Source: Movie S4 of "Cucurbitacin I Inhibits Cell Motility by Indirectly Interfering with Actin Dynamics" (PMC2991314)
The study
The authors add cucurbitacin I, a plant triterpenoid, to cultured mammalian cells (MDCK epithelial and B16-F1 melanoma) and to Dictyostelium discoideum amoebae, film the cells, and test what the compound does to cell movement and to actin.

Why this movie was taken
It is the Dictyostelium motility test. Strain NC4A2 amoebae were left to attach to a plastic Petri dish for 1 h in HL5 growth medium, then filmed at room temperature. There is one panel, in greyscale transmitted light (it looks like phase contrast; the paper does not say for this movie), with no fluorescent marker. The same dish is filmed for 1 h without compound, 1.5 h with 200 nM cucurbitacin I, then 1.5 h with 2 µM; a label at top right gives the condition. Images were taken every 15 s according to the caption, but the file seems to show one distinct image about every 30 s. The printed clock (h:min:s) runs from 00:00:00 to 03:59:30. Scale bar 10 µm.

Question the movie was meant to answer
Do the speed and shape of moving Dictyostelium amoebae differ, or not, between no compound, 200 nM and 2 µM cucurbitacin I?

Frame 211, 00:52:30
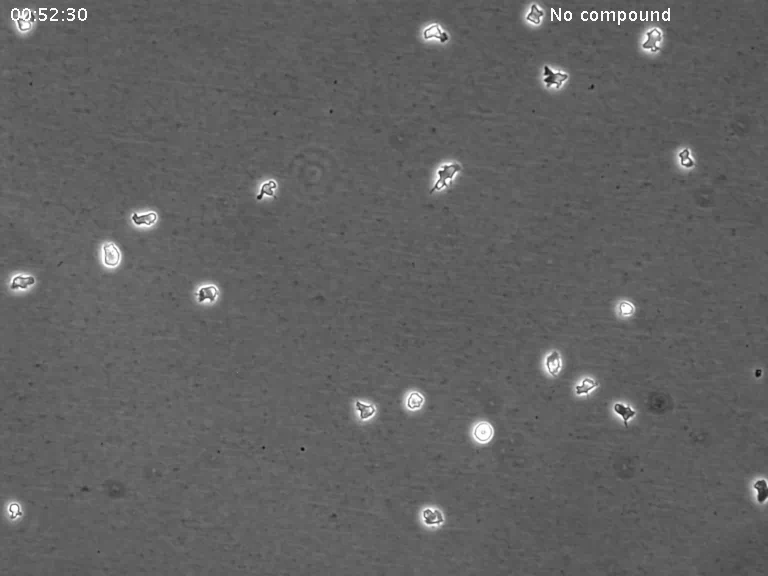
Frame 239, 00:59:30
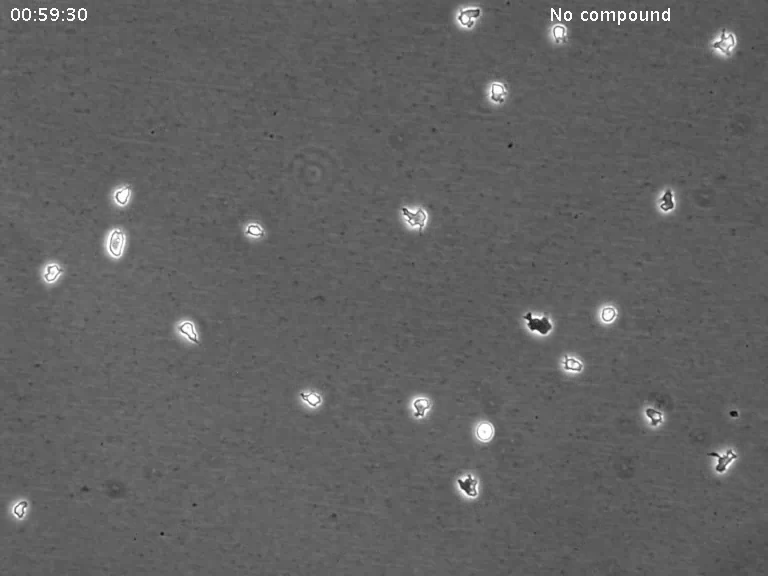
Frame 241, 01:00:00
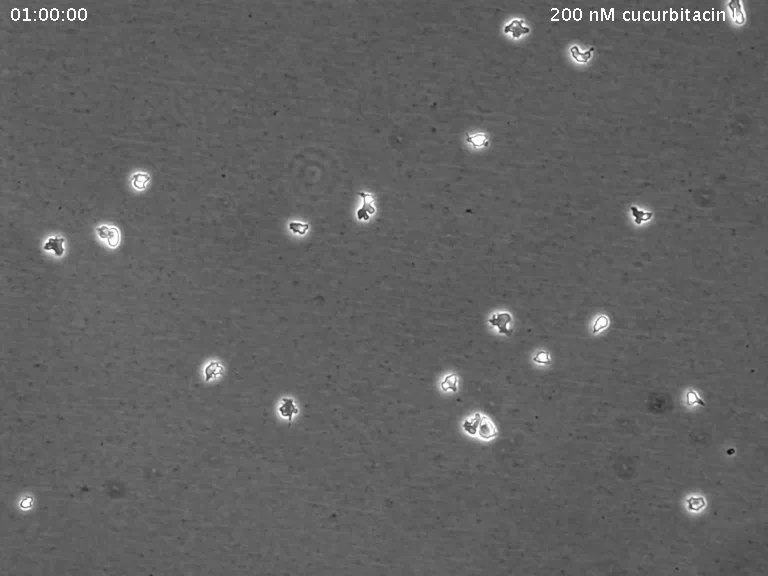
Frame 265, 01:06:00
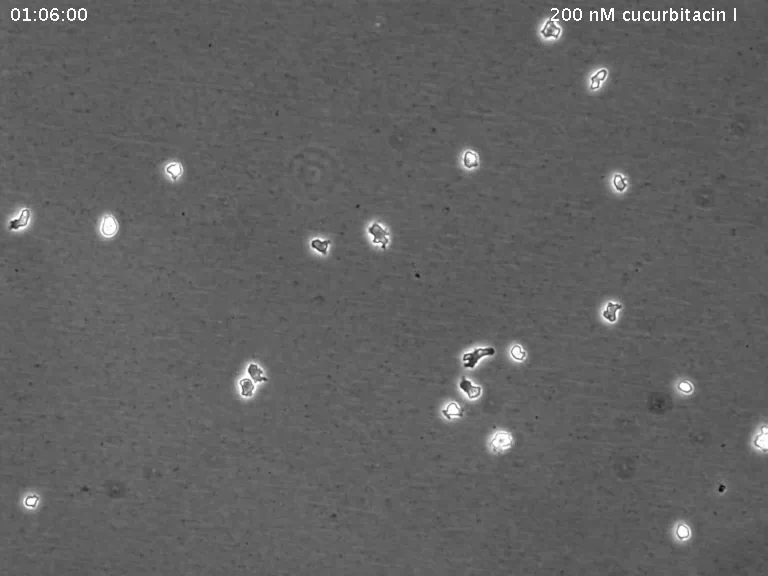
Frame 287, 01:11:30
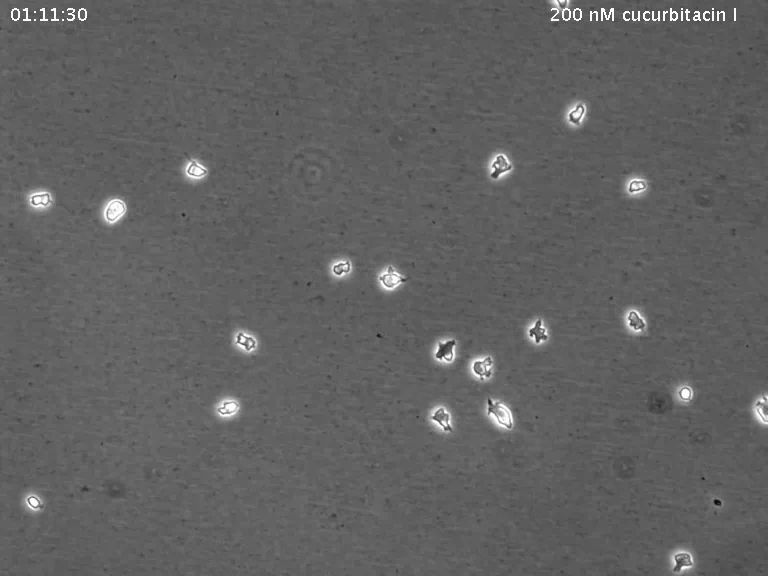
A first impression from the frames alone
Several amoebae collect around a long-rounded large cell that then respreads without visible cleavage: possible stalled mitosis with visiting neighbours. Seen: a large cell becomes smooth and round and barely moves for many minutes. Several neighbours lie close to it at 00:48, although the field has ample empty space. At 01:00-01:01:30 a short chain of cells leads up to it and one presses against it. It then becomes oval, ruffled and motile, with no cleavage seen. Known: Dictyostelium cells round up for mitosis, and neighbours have been reported to be drawn to dividing cells and to help daughters separate. Inference: this may be mitosis that ended without cytokinesis, leaving a binucleate cell, with a local cue attracting visitors. The notes treat rounding and contacts separately and never ask whether the visits are directed. Chance encounters and simple loss of adhesion remain good alternatives, and the uncounted drug-addition pause hides part of the event.

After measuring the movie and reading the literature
Large amoeba rounds up, respreads without visible division
In one film, 1 unusually large, sluggish amoeba became a still, smooth ball for at least 11 minutes and, after an unfilmed pause of about 7 minutes, was spread out again and apparently undivided; whether it was in mitosis cannot be told, and no drawing-in of neighbours was shown.

Two decisive tests cannot be run: no nuclear marker shows whether this cell was in mitosis, and the moment it left the rounded state was not filmed. What follows concerns 1 cell in 1 film.

Late in the untreated hour a large amoeba stops crawling and becomes a smooth bright ball, from about frame 195 to 239, at least 11 min. It is exceptionally still. At the next image it is spread and ruffled, with another cell against it. That image is about 7 min later, not 30 s: cells have moved a median 34 px while fixed marks stay put. A completed division in the pause is unlikely, since 21 cells match 21 and the cell stays large. A furrow that formed and regressed is not excluded.

The film has 1 clear division among 40 inspected track splits. That cell was a smooth ball for about 4 min, then furrowed and split. The focal cell kept this form about three times longer, with visible inner structure for most of the time. But other measures do not separate them: before cleavage the dividing cell was also quiet and rounded for 13.0 min by the detector that gives 13.5 for the focal cell, and its outline shrank similarly. The focal cell also brightened at the end. Since it had been large and sluggish from the start, and another large cell was rounded for long without dividing, I slightly favour interphase rounding, about 50%, with mitosis without a furrow about 30%, a regressed furrow about 10% and the rest shared among other rivals. Cause and nuclear number are untested.

Neighbours do not head towards it: mean heading is -0.24 in the smooth phase and 0.02 over the longer window, against a null of zero, and 3 of 3 close cells tracked throughout ended farther away. This excludes only strong attraction; a moderate bias would be missed in most such windows. Against my reading, crowding is mildly high and one cell closed from 166 to 55 px, as 4 of 71 random pairs did. The nearest study found no attraction to dividing Dictyostelium cells.

The source paper does not describe the event in the passages searched; Figure 5 plots two moving cells and Figure 6C is a different experiment. The rounding is real; the stalled mitosis is undecided; the gathering is unsupported.

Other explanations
1. Mitosis, perhaps of a cell already multinucleate, ending without a furrow, about 30%. For: sphere, stillness, shrinking outline and late brightening, all shared with the dividing cell before cleavage. Against: smooth ball at least 11 min against about 4 min here and a published 2-5 min lag; no furrow filmed; no nuclear marker.
2. Furrow formed and regressed in the pause, about 10%. For: the gap is about 7 min; furrow formation took about 4 min in the film's own division. Against: no direct evidence.
3. Completed division in the pause, about 5%. Against: 21 cells match 21, the cell stays large. The partner match rests on a 59-px move, long but not extreme.
4. Dying or damaged cell, under 3%. Against: it later crawls for over an hour.
5. Cucurbitacin causing the rounding, under 1%: it precedes the compound.
Separately, neighbours attracted: about 10%. Strong attraction is argued against by the heading test; weak attraction is not excluded. Mild crowding and one persistent approach favour it; net outward movement and a visitor that left (frames 121-157) do not.

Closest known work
Nearest for visits, PMC6562445 (opened): neighbours of dividing Dictyostelium cells are not attracted (mean index 0.066 within a 100-µm circle, n = 212; no response to furrow fluid, n = 51); contacts are by chance, then cortical flow. Same: no directed heading. Differs: our cell shows no furrow.
Nearest for failed division, PMC5735089 (opened): non-adherent wild-type cells become spherical, furrow, fail abscission and become binucleate (55 of 55); furrow closing about 161 s on ordinary substrate. Differs: they always furrow; ours is on plastic.
PMC7349700 (opened): unilateral furrows in multinucleate cells; failures mainly in myosin-II-null cells. Differs: furrows seen, mutant or fused cells.
PMC3776220 (opened): spherical rounding at mitotic onset in wild type; 2-5 min lag before spindle elongation. Differs: the delayed mitosis and failure are in gskA mutants.
PMC10165398 (abstract only): interphase animal cells round on partial loss of adhesion. Differs: animal cells.
Left as new: one unlabelled, untreated cell rounding for at least 11 min on plastic and respreading apparently undivided; no new mechanism.

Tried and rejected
Splice: frame 239 to 241 is the largest jump (5.24 against a median of 1.27) and hides about 7 min. Drift: fixed marks stay. Population-wide change at either addition: median area and circularity steady. Can the film show a division: yes, 1 clear one; 40 track splits inspected in all, the other 39 look like contacts, encounters or tracking breaks, though divisions without a detected split could be missed. Directed approach: nulls in a check, power; around the one dividing cell the same statistic is 0.11 (711-801) and -0.19 (765-801), no directed visits either. Duration, silhouette shrinkage and quietness as signs against mitosis: rejected, because the dividing cell shows them too. Cell identity after about frame 800: unsafe, not used. Frequency of spontaneous binucleate NC4A2 cells: no usable figure.

